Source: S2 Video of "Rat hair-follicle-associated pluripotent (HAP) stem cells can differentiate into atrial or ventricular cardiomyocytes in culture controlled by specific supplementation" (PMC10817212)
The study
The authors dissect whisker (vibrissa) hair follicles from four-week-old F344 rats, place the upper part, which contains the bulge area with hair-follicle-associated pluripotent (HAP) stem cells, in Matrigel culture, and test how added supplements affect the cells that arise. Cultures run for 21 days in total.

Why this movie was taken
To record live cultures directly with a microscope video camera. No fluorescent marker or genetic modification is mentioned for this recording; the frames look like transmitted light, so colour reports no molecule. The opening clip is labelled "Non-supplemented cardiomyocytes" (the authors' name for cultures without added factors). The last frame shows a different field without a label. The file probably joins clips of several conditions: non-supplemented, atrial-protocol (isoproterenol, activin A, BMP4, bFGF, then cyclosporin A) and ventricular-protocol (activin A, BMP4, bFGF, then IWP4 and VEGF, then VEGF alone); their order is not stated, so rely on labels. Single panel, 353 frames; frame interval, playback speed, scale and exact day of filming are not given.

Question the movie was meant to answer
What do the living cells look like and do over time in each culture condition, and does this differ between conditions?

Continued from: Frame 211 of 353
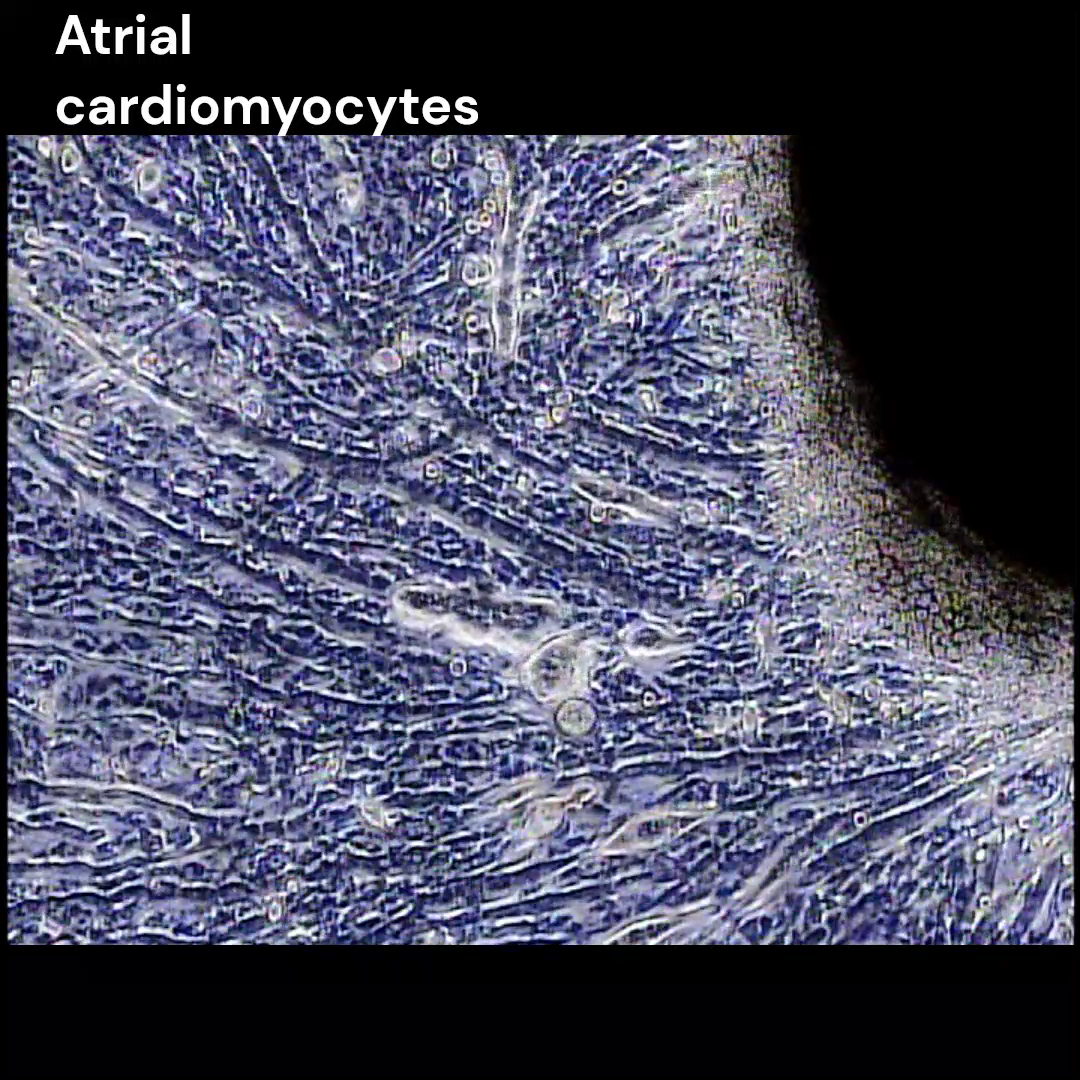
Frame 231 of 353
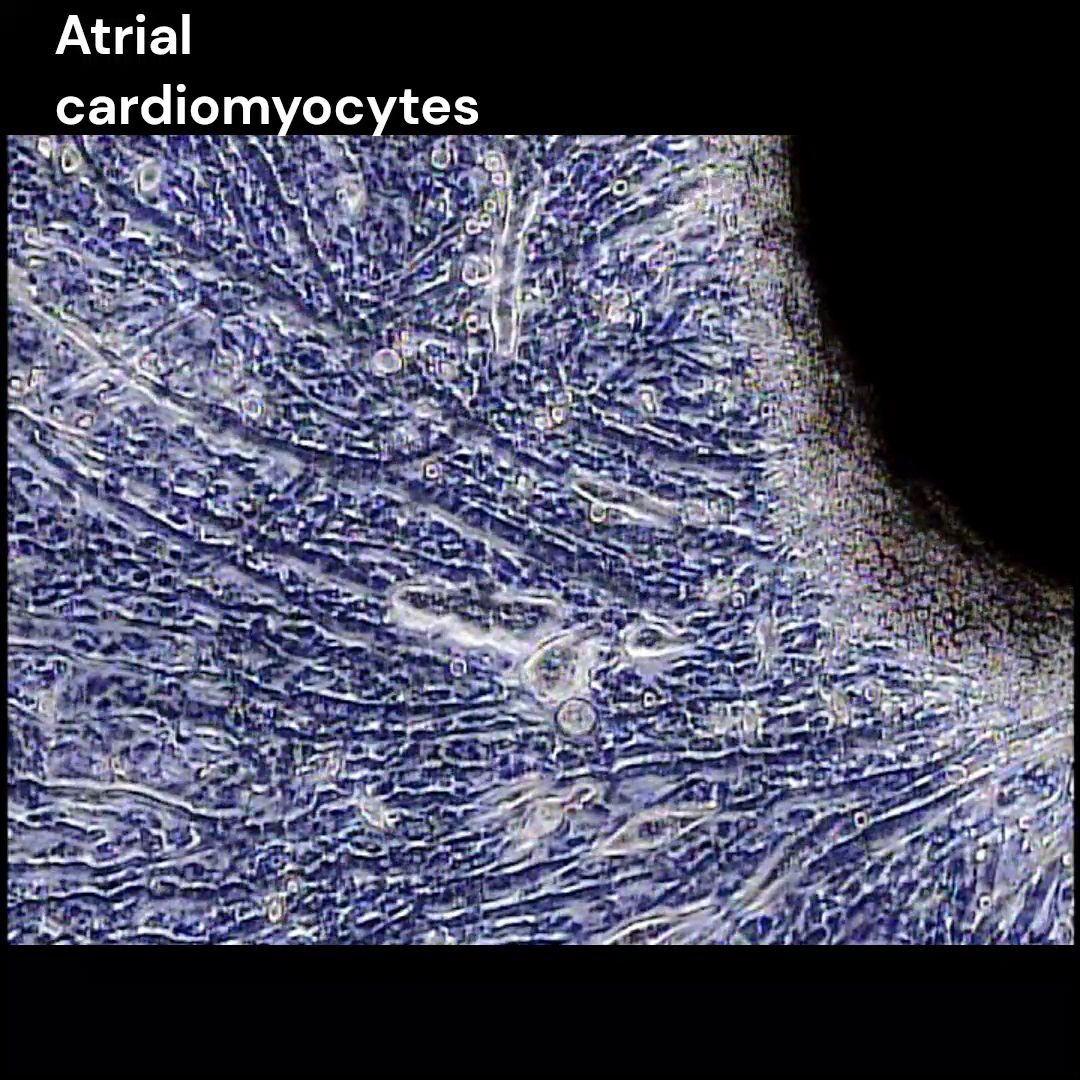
The atrial-protocol outgrowth beats once more at frame 216 and then falls silent, while the explant margin keeps its rhythm. The margin contracts at 216, 224 and about 230, still six to eight frames apart. At 223–224 and 230 the rounded cells and the cells below the upright tube show no matching pull; only the margin and the tissue near the top of the tube move. This is the same pattern as the missed beat at 132–133.

Two failures in a row suggest that the link from margin to outgrowth is fragile. In cardiac tissue an impulse dies out when a small source must excite a larger or poorly coupled mass, for instance across a bridge of fibroblasts. Alternatively, the outgrowth may have its own pacemaker that paused. Calcium imaging would be needed to tell a blocked impulse from cells that were excited but did not shorten.

The whole field shifts very slightly from about frame 228, too little and too uniformly to be a contraction. Overall this culture beats more widely than the unsupplemented one, at nearly the same shortest interval in frames.

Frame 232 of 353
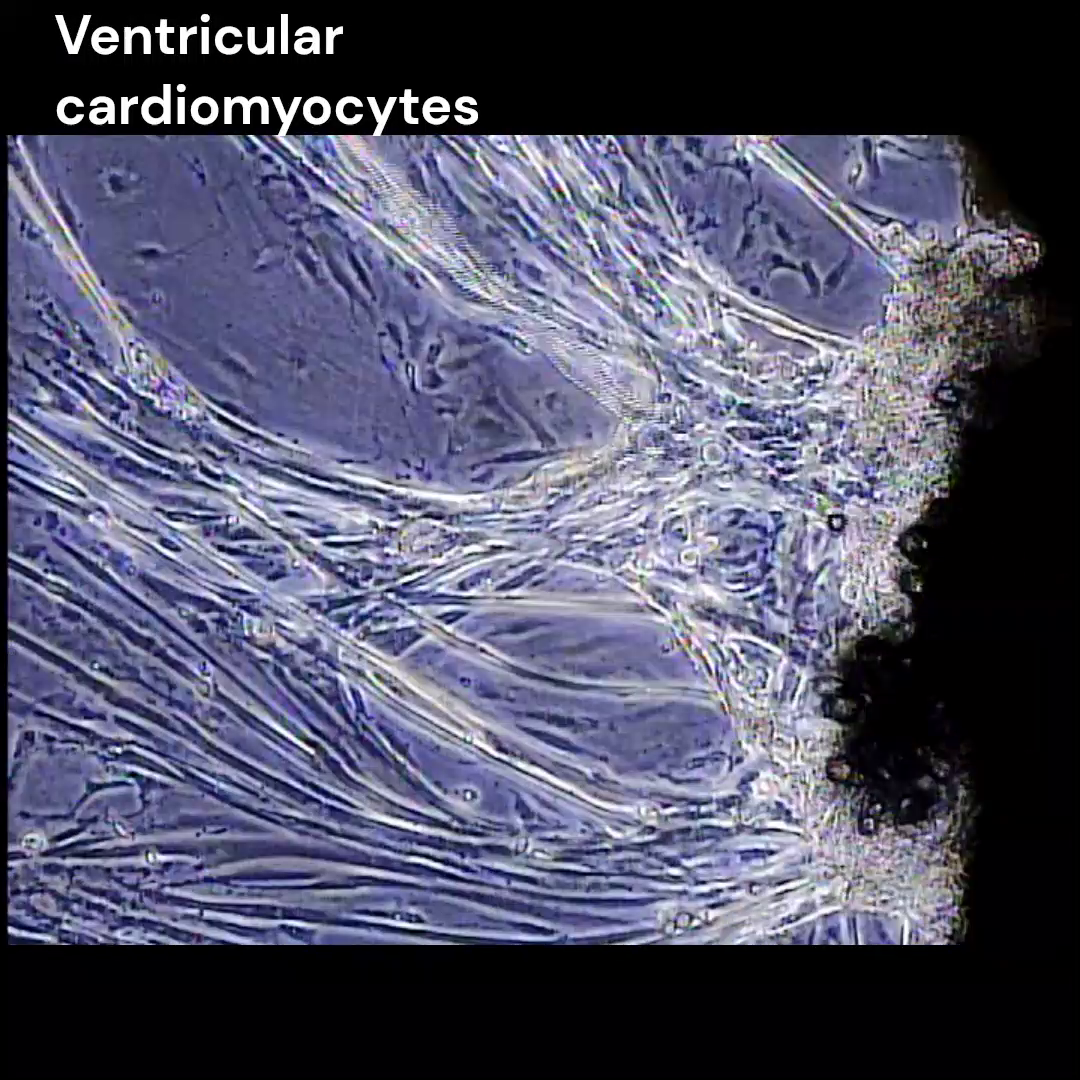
The movie now turns to a third culture, grown under the ventricular protocol, so the change from the last frame is one of culture, not of cell behaviour. Here the cells have gathered into thick cables that converge on the ragged explant margin and leave gaps holding only a few flattened cells. This probably reflects strong traction that bundles cells and matrix into tension-bearing cords, though sparser outgrowth could look similar, and one field cannot credit the supplements.

In pluripotent stem cells, IWP4 blocks Wnt secretion after activin A and BMP4 have induced mesoderm, favouring cardiac fate, while VEGF supports cardiovascular progenitors. "Ventricular" is still the authors' label.

The thick cable reaching the explant carries fine, comb-like serration. At this magnification it cannot be sarcomere striation; it could be interlacing from rapid cable movement, or merely a recording artefact. Repeated displacement and recoil of this cable would be the evidence for beating.

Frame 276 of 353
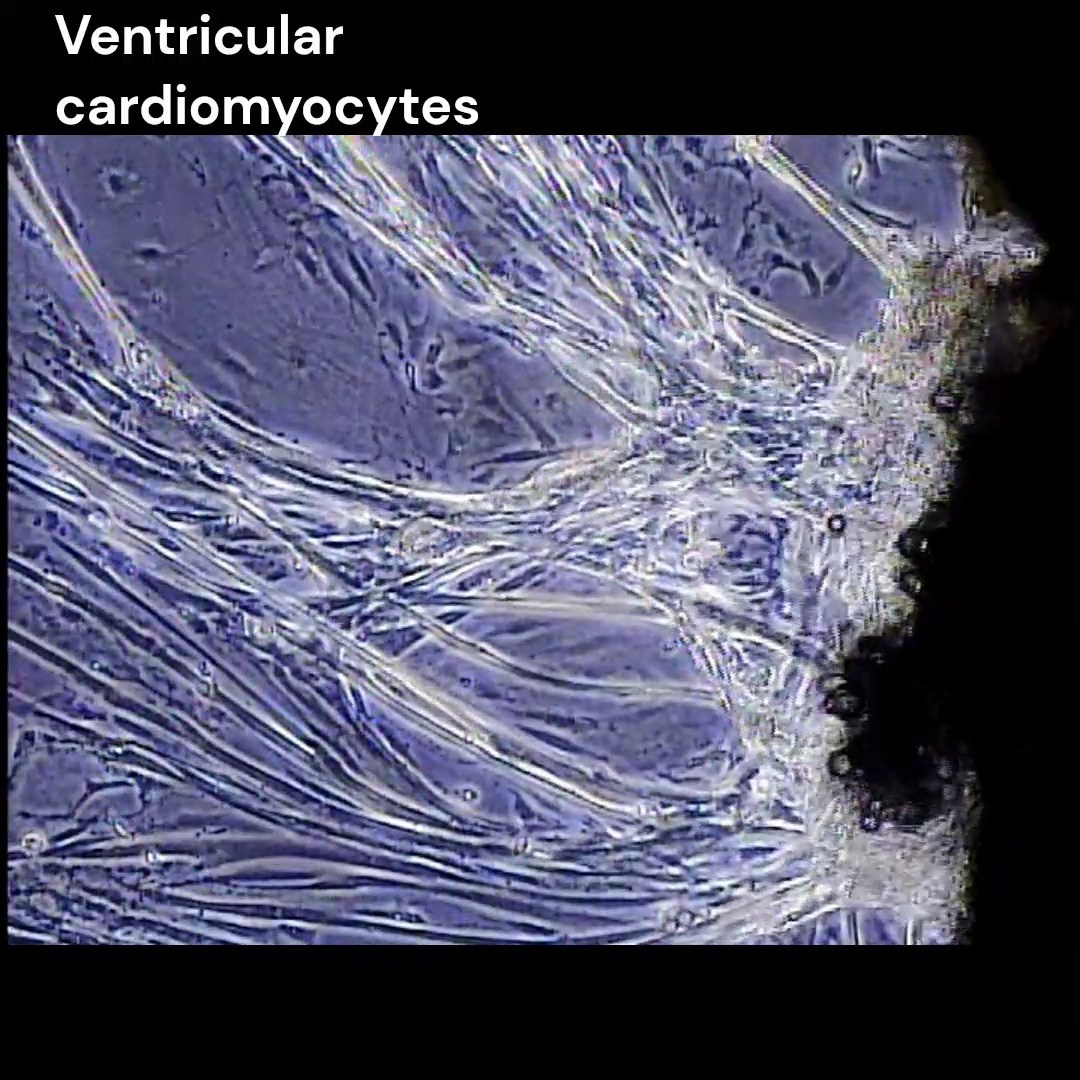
The ventricular-protocol culture beats strongly, and two parts of it beat at different moments. The explant margin and the dense hub of cells beside it contract at about frames 238, 250, 263 and 276. The upper margin and hub are pulled one way and the lower margin the other, so they converge on the middle of the margin, and each beat reaches its peak in one or two frames and relaxes over about four. A round cell at the margin moves by roughly a third of its own diameter. Distant cables are tugged slightly, while flattened cells in the gaps stay still.

The oblique cable running into the hub contracts on its own at 233, 246, 258 and 269. Its comb-like serration is rapid motion caught by interlacing, and the hub and margin are drawn toward it, so the cable is actively shortening. It starts nine frames after the margin at first, then seven by the third beat, so the phase is changing.

Both parts beat about every 12–13 frames. The near-simultaneous start along the whole margin suggests good electrical coupling there. The cable probably has its own pacemaker or a slow, variable link to the margin.

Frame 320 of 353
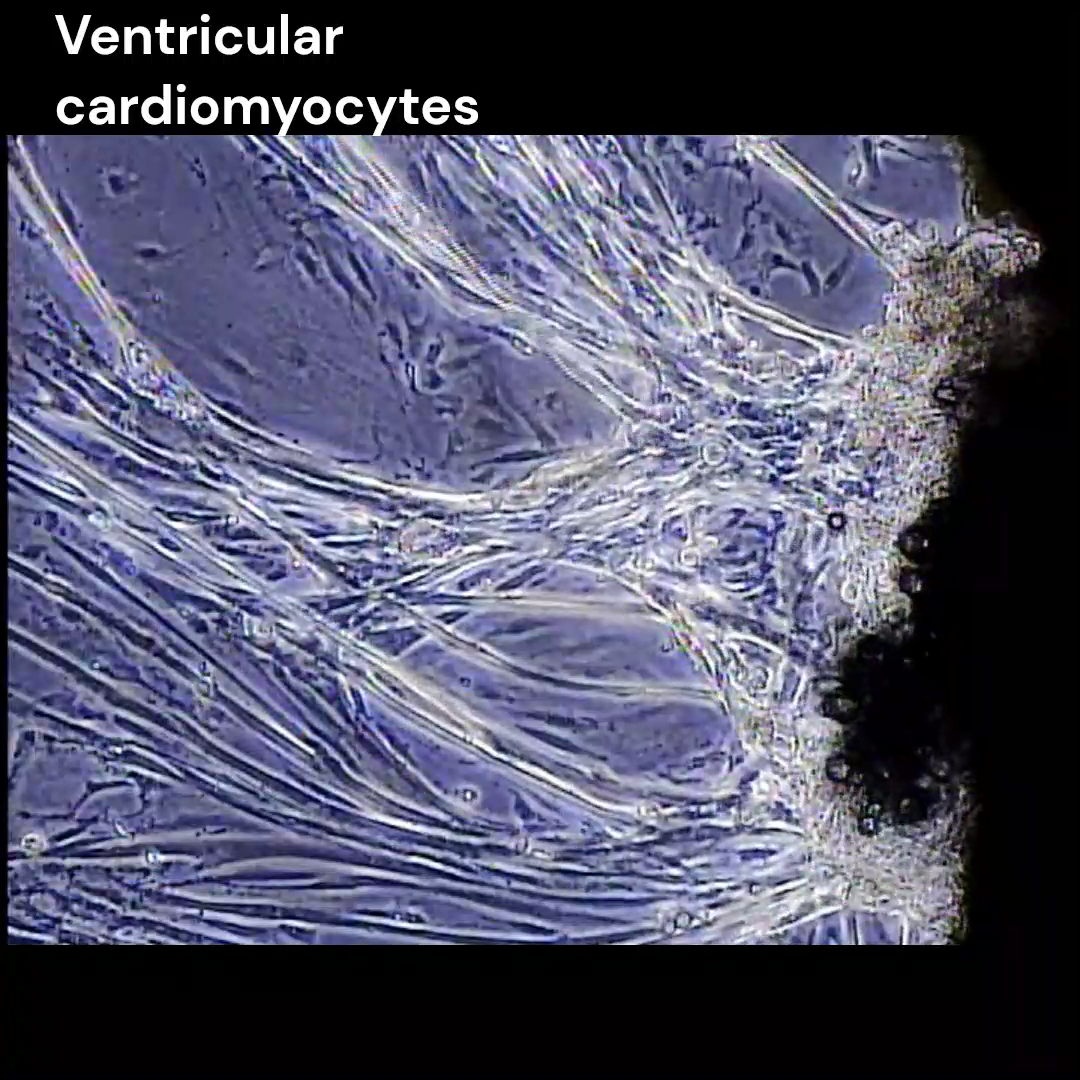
The ventricular-protocol culture keeps both of its rhythms. The margin and hub contract at about frames 290, 303 and 315, and the oblique cable at 281, 294, 306 and 318. Near 283, 298 and 313 both parts are relaxed or nearly so and their cells look sharp. The blur around 291 and 303–305 is the margin's own contraction and recoil, and the serrated cable at 320 is the cable relaxing after its beat at 318, which the margin does not share.

The cable now starts five frames after the margin at 289–294 and only three or four frames after it at the next two beats, compared with nine early in the clip. Two free-running pacemakers of slightly different rate would drift in this way, and coupling that gradually pulls them together would do so too.

The margin's parts still contract within about one frame of each other, as expected of well-coupled heart muscle, although one large contractile mass pulling on passive neighbours is hard to exclude. Contraction in one or two frames and slower relaxation fit calcium release followed by reuptake in cardiomyocytes. Nothing visible identifies the cells as ventricular.

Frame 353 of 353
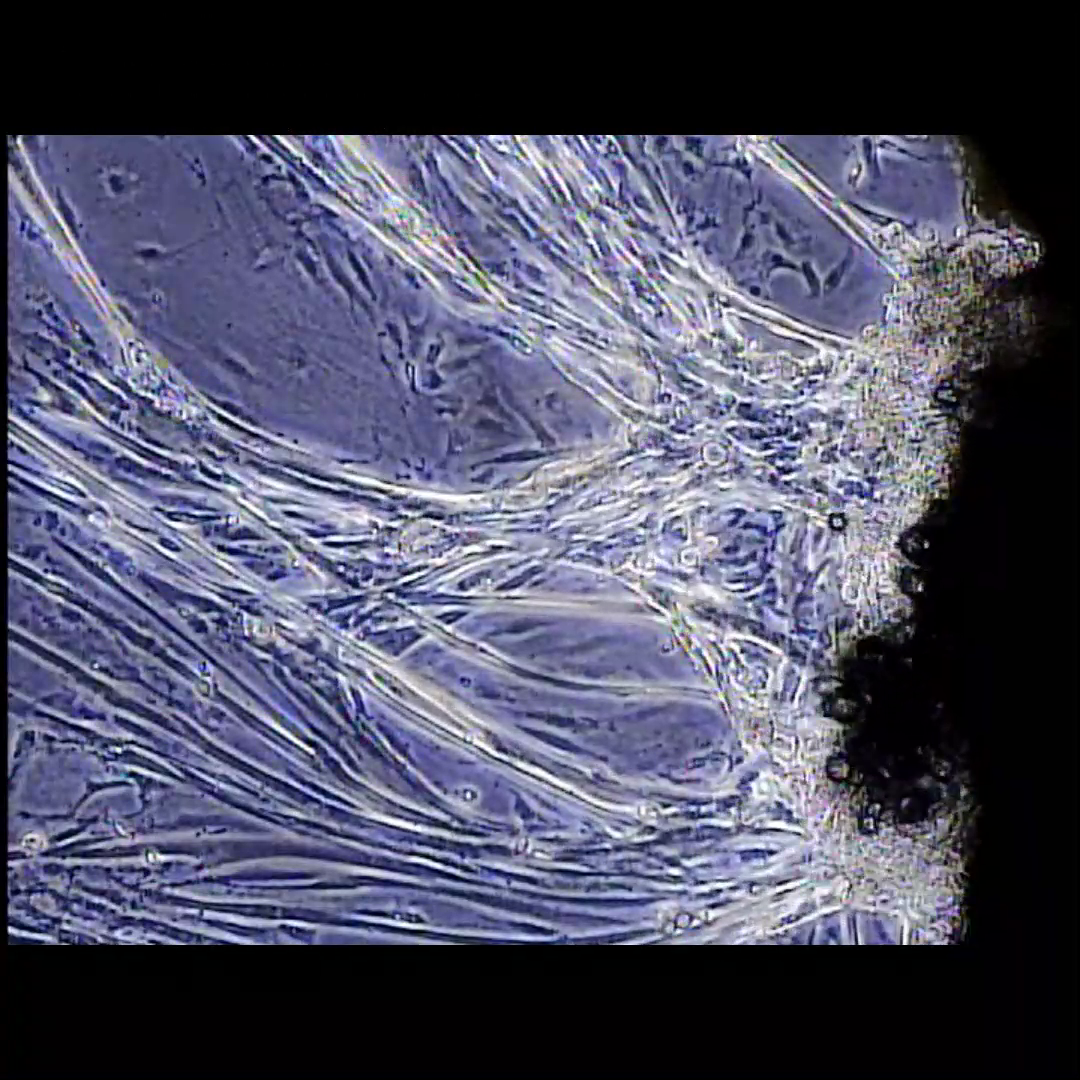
The ventricular-protocol culture is still beating as the movie ends. The margin and hub contract at about frames 327, 339 and 351, with the same size and the same converging pull as before. The oblique cable contracts at about 330 and 344, starting three or four frames after the margin. That delay has now held over several beats, so the two rhythms may be settling into step, but the clip is too short to show it. In other cardiac cultures, gap-junction coupling allows one group of cells to pace another.

At 352 the label disappears and the margin is suddenly relaxed, whereas earlier beats took about four frames to recover. The last two frames therefore come from another moment of this field, and their stillness is only the rest between beats.

Across the movie all three cultures beat. The unsupplemented one contracts weakly and only at its margin, the atrial one moves patches of the outgrowth, and the ventricular one pulls hardest, about half as often per frame. One field per condition cannot credit the supplements. Troponin staining, calcium imaging and chamber-specific myosins would test identity.

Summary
All three whisker-follicle cultures contain cells that beat: brief, local shortening followed by elastic recoil, while distant cells stay still. In the unsupplemented culture (frames 1–122) only patches along the explant margin beat. The upper patch moves by less than a tenth of a small round cell's width, about six frames apart at its fastest but with pauses of 15–18 frames; neighbouring patches keep other time. In the atrial-protocol culture (123–231) several parts of the outgrowth contract nearly together every 6–7 frames, but they miss beats at about 133, 224 and 230 while the explant margin continues. In the ventricular-protocol culture (232–353) the margin and adjoining hub contract about every 12.6 frames and pull a round cell through roughly a third of its diameter. An oblique cable beats separately, about every 12.3 frames. The repeated fast shortening supports cardiomyocytes, in which calcium release drives sarcomeres. No migration or division is visible within a clip. The last two frames are a cut to the ventricular field at rest.

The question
The movie shows what the living cells look like and that they beat in every condition. The beating differs in extent, strength and timing: weak, patchy and irregular without supplements; wider and faster in the atrial field; strongest, broadest and about half as frequent in the ventricular field. In human stem-cell cultures, ventricular cells likewise contract more slowly and vigorously than atrial ones (PMC6946709), so the pattern fits the labels. The beat rates can be compared only if all clips play at the same speed, and beats per minute are unknown. The unsupplemented patches have nearly the same shortest interval as the atrial field, so beating itself does not require the supplements. With one field each, the differences cannot be credited to the supplements, and chamber identity is not shown. The authors' companion SiR-actin recording shows cross-striations about 2.5 µm apart in a ventricular-protocol cell, which supports striated muscle in that condition; these particular beating cells were not stained.

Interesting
1. The ventricular oblique cable and explant margin keep separate time. The cable starts nine frames after the margin at first and three or four frames after it later, then stays near that delay. I am confident in the shift; whether two pacemakers drift or become entrained is a guess. A longer calcium recording, then cutting the junction or blocking gap junctions, would tell.

2. The atrial-protocol outgrowth misses beats at about 133, 224 and 230 while the explant margin contracts on time. Impulses probably fail to spread from the margin, although a pausing second pacemaker is possible. Voltage or calcium imaging would show whether the silent cells were excited, and connexin-43 staining could locate a weak bridge.

3. The unsupplemented margin beats without added factors, in patches that change their order. This suggests that cells near the follicle can become contractile unaided and that supplements might mainly affect how widely they spread, couple or mature. My confidence in the beating is high and in this interpretation low. Counting beating area, rate and troponin-positive cells across replicate cultures would test it.

